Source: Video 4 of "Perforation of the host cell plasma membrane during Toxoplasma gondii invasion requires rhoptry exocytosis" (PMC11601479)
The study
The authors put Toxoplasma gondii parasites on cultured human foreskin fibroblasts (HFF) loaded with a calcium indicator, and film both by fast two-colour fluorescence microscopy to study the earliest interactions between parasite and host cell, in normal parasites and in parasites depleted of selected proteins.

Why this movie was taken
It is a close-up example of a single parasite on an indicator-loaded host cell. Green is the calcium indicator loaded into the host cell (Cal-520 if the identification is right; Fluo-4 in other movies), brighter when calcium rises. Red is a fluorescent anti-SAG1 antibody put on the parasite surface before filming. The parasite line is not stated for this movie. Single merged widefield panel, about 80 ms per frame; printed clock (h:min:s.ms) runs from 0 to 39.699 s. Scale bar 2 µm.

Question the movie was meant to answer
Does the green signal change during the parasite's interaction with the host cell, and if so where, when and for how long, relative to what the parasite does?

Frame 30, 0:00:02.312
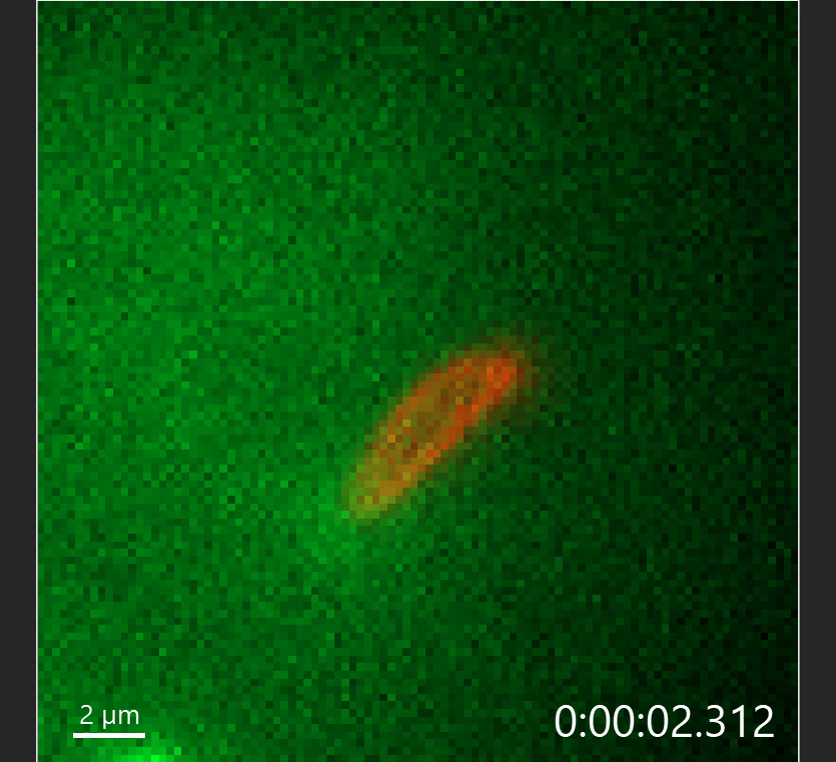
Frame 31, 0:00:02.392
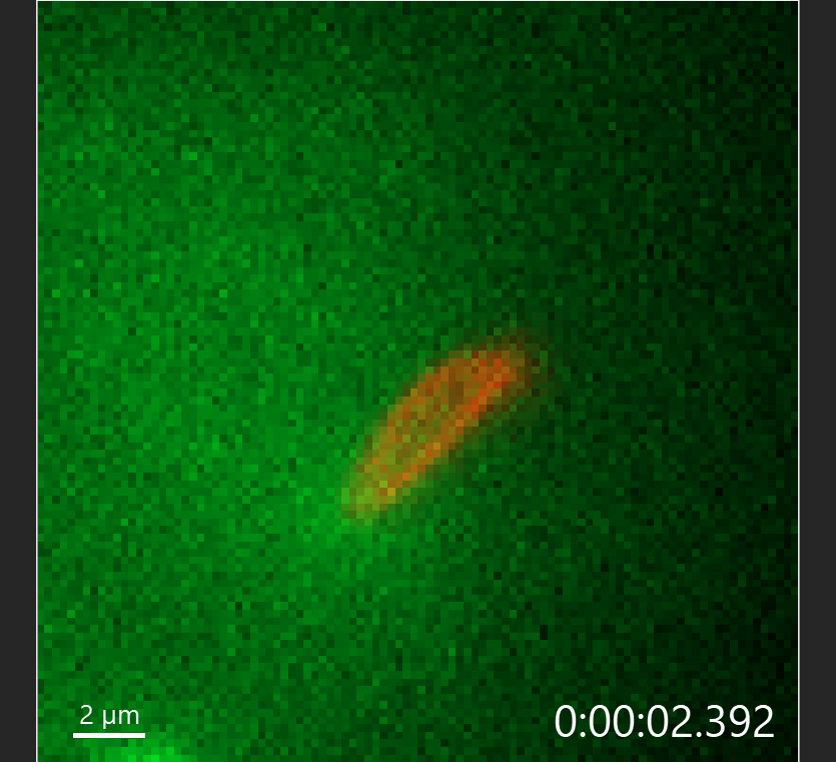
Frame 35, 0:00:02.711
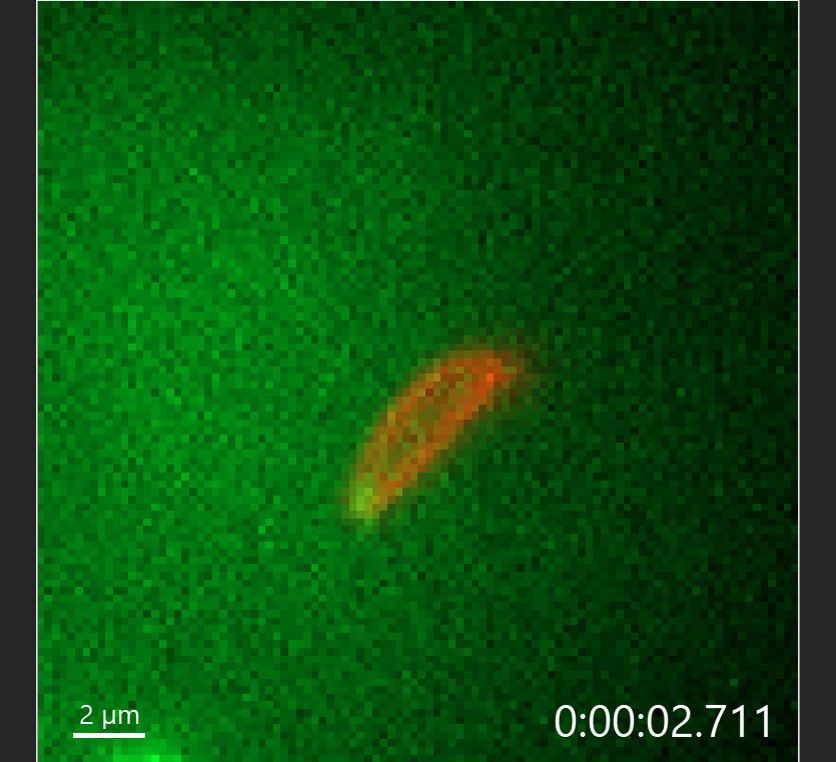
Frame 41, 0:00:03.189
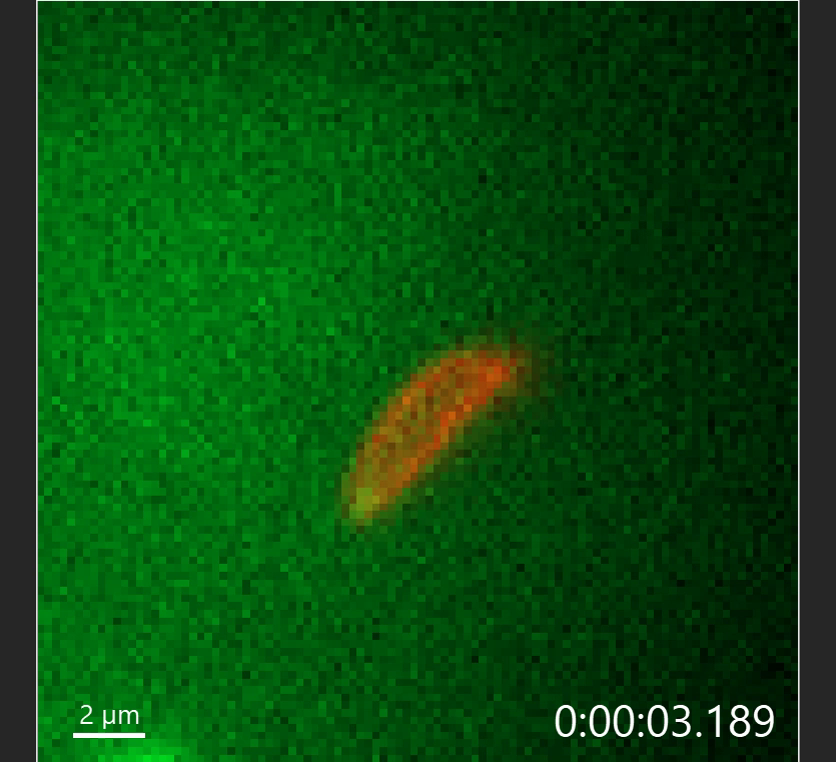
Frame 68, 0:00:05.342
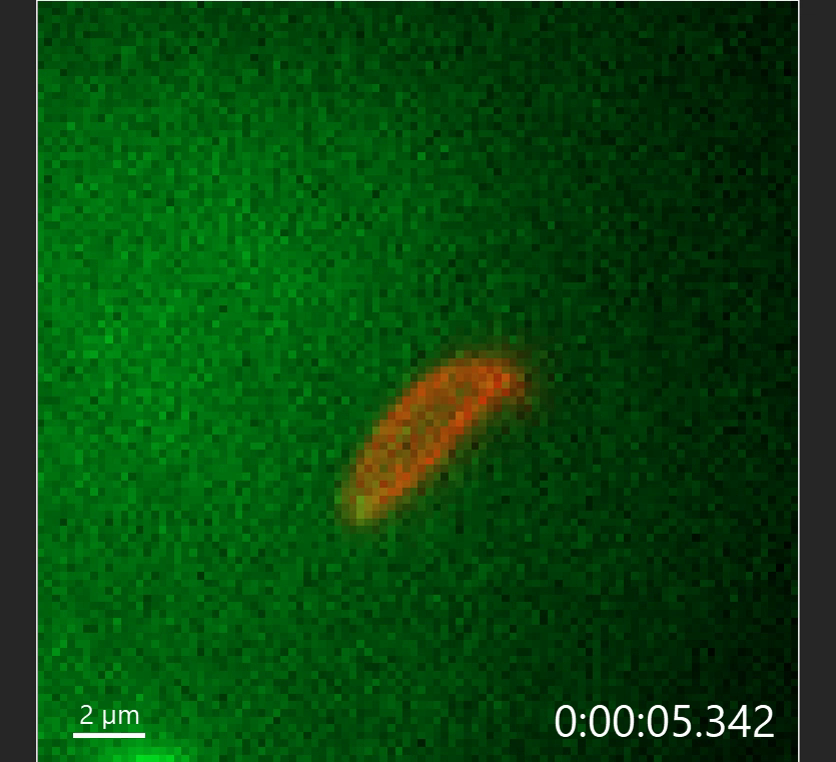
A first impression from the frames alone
A sub-micrometre indicator spot stays at the apical tip for about 6 s and does not follow the host calcium decay. Seen: a compact indicator signal appears at the tip as the halo fades (clear at frame 35), is still present at frames 57, 68 and 72 when the host is nearly at baseline, and is lost by about 8.5 s. According to the notes it is nearly level while host calcium falls several-fold. Knowledge: free calcium-bound dye should leave such a small volume in tens of milliseconds. Inference: the signal sits in a restricted compartment. Host indicator may have passed into the parasite's apical end through a transient connection at rhoptry discharge, the reverse of the usual direction of injection. A pinched host pocket under the tip, or a weak continuing leak, is not excluded.

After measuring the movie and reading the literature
Host dye lights up the invading parasite's tip
After the parasite triggers a brief calcium flash in the host cell, a tiny bright dot stays at the parasite's front tip for about six seconds while the flash fades, an effect the authors themselves filmed, captioned and interpreted.

When a Toxoplasma tachyzoite touches this fibroblast, host calcium flashes at the parasite tip and spreads. As the flash collapses, a compact green spot remains inside the tip of the SAG1 outline. In this one event, host signal beside the tip halves in 0.40 s and the spot in 3.4 s. During frames 61-75 the host is nearly at baseline (+1.0) while the spot is +29.6 ± 1.1; at frames 101-108 it is still +9.7 ± 1.3. The gain is confined to the tip. The spot is level for about two seconds only, then declines.

The spot peaks after the flash in 4 of 4 films with an invading parasite. In one of them, media-5, it travels about 3.5 µm with the apex through the junction. Not everything agrees: in media-3 the spot is delayed but decays hardly more slowly than the host, and the late host trace of media-5 is unusable. What is seen is a spot carried by the parasite apex. That host dye entered, and that the compartment is a rhoptry, is untested: it needs a calcium-insensitive dye and an apical marker.

None of the main finding is new. The supplement names three films, including this one by file order, for the dot. Supp. Fig. 8 shows it crossing the junction. The discussion proposes two-way transfer into an interior compartment, likely the rhoptries. The published version adds kymographs and reverse dye diffusion. Weiss 2015 reported a similar spot in 112 of 248 malaria merozoite invasions. The decay comparison is a small quantitative addition.

One lead came from looking for a film without the dot. In Supp. Video 2 an NdP1-depleted parasite perforates and, by its legend, fails to invade. My first measurement missed its apex. Re-measured, a spot rises there after the transient, from 5-6 to 16 with noise about 1, and moves with the apex for about 2.5 µm, while the SAG1 outline stays whole. Apical edge sharpness hardly changes and the mid-body spot does not brighten, so focus is an unlikely cause. Supp. Fig. 7 shows only the host transient for this film, and the published passages cite it only for that. This is one parasite with earlier green signal of its own, so pre-loaded dye remains possible. Counting apical spots in non-invading, transient-positive parasites would decide it.

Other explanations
1. Calcium rise in indicator already in the parasite, no transfer (about 12%). For: the media-4 parasite has a mid-body green spot before its transient. Against: the main movie's body gains almost nothing and its tip showed no spot beforehand. Untested; not excluded.

2. Pinched host pocket or tip vacuole carried with the apex (about 8%). For: it would sit at the tip and could move inwards. Against: the spot lies inside the SAG1 outline in the main movie, and in media-4 it moves about 2.5 µm with a parasite that does not enter. A carried membrane-bound pocket is not excluded.

3. Weak continuing leak into host cytosol under the tip (about 4%). For: a small leak could make a small spot. Against: the spot moves past the junction in media-5.

4. Bleed-through, superposition, focus or display artefact (about 1% for the main movie). Against: tip-only gain, no pre-event contrast, no saturation, other films.

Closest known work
- PMC11601479 (source; opened). Same observation and same interpretation. Spot-versus-host decay numbers not found.
- PMC12549874 (EMBO Rep 2025, published version; opened by passages; Fig. EV5 legend read, image not seen). Nearest. The dot is 'often' seen, develops after the transient, lasts a few seconds and tracks with the tip (kymographs). It says Fluo-4 diffuses in reverse through the perforation, with calcium bound or met inside. It cites Movies EV1 and 3-5 for the dot; Movie EV2 is cited only for the aberrant transient.
- PMC4344246 (Weiss 2015, P. falciparum; opened by passages). Same kind: punctate apical Fluo-4 in 112 of 248 invasions, 11.3 s on average, with a rhoptry/red-cell mixing model. Differs in species and slower imaging.
- PMC12549902 (companion electrophysiology; opened by keyword). Same perforation; no dot in those passages.

Left as new: decay numbers, and possibly the dot in one non-invading parasite.

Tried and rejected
- Red bleed-through and superposition: rejected by mid-body and rear controls.
- Repeated frames and saturation: rejected.
- Spot as a scaled copy of host signal: rejected, since it peaks late in 4 of 4 invading films.
- First scale (54 px/µm): wrong, the bar reading included the panel border; corrected to 36 px/µm.
- First media-4 control sampled a point off the true apex and seemed to show no dot. Re-measured at the apex, it reversed.
- Focus change as the cause of the media-4 spot: tested and unlikely.
- Media-7 dip and recovery (about 80, 59, 93 at frames 97-117): seen once, focus not tested, so no longer used as evidence.
- 'Level for 6 s': only about 2 s is level.

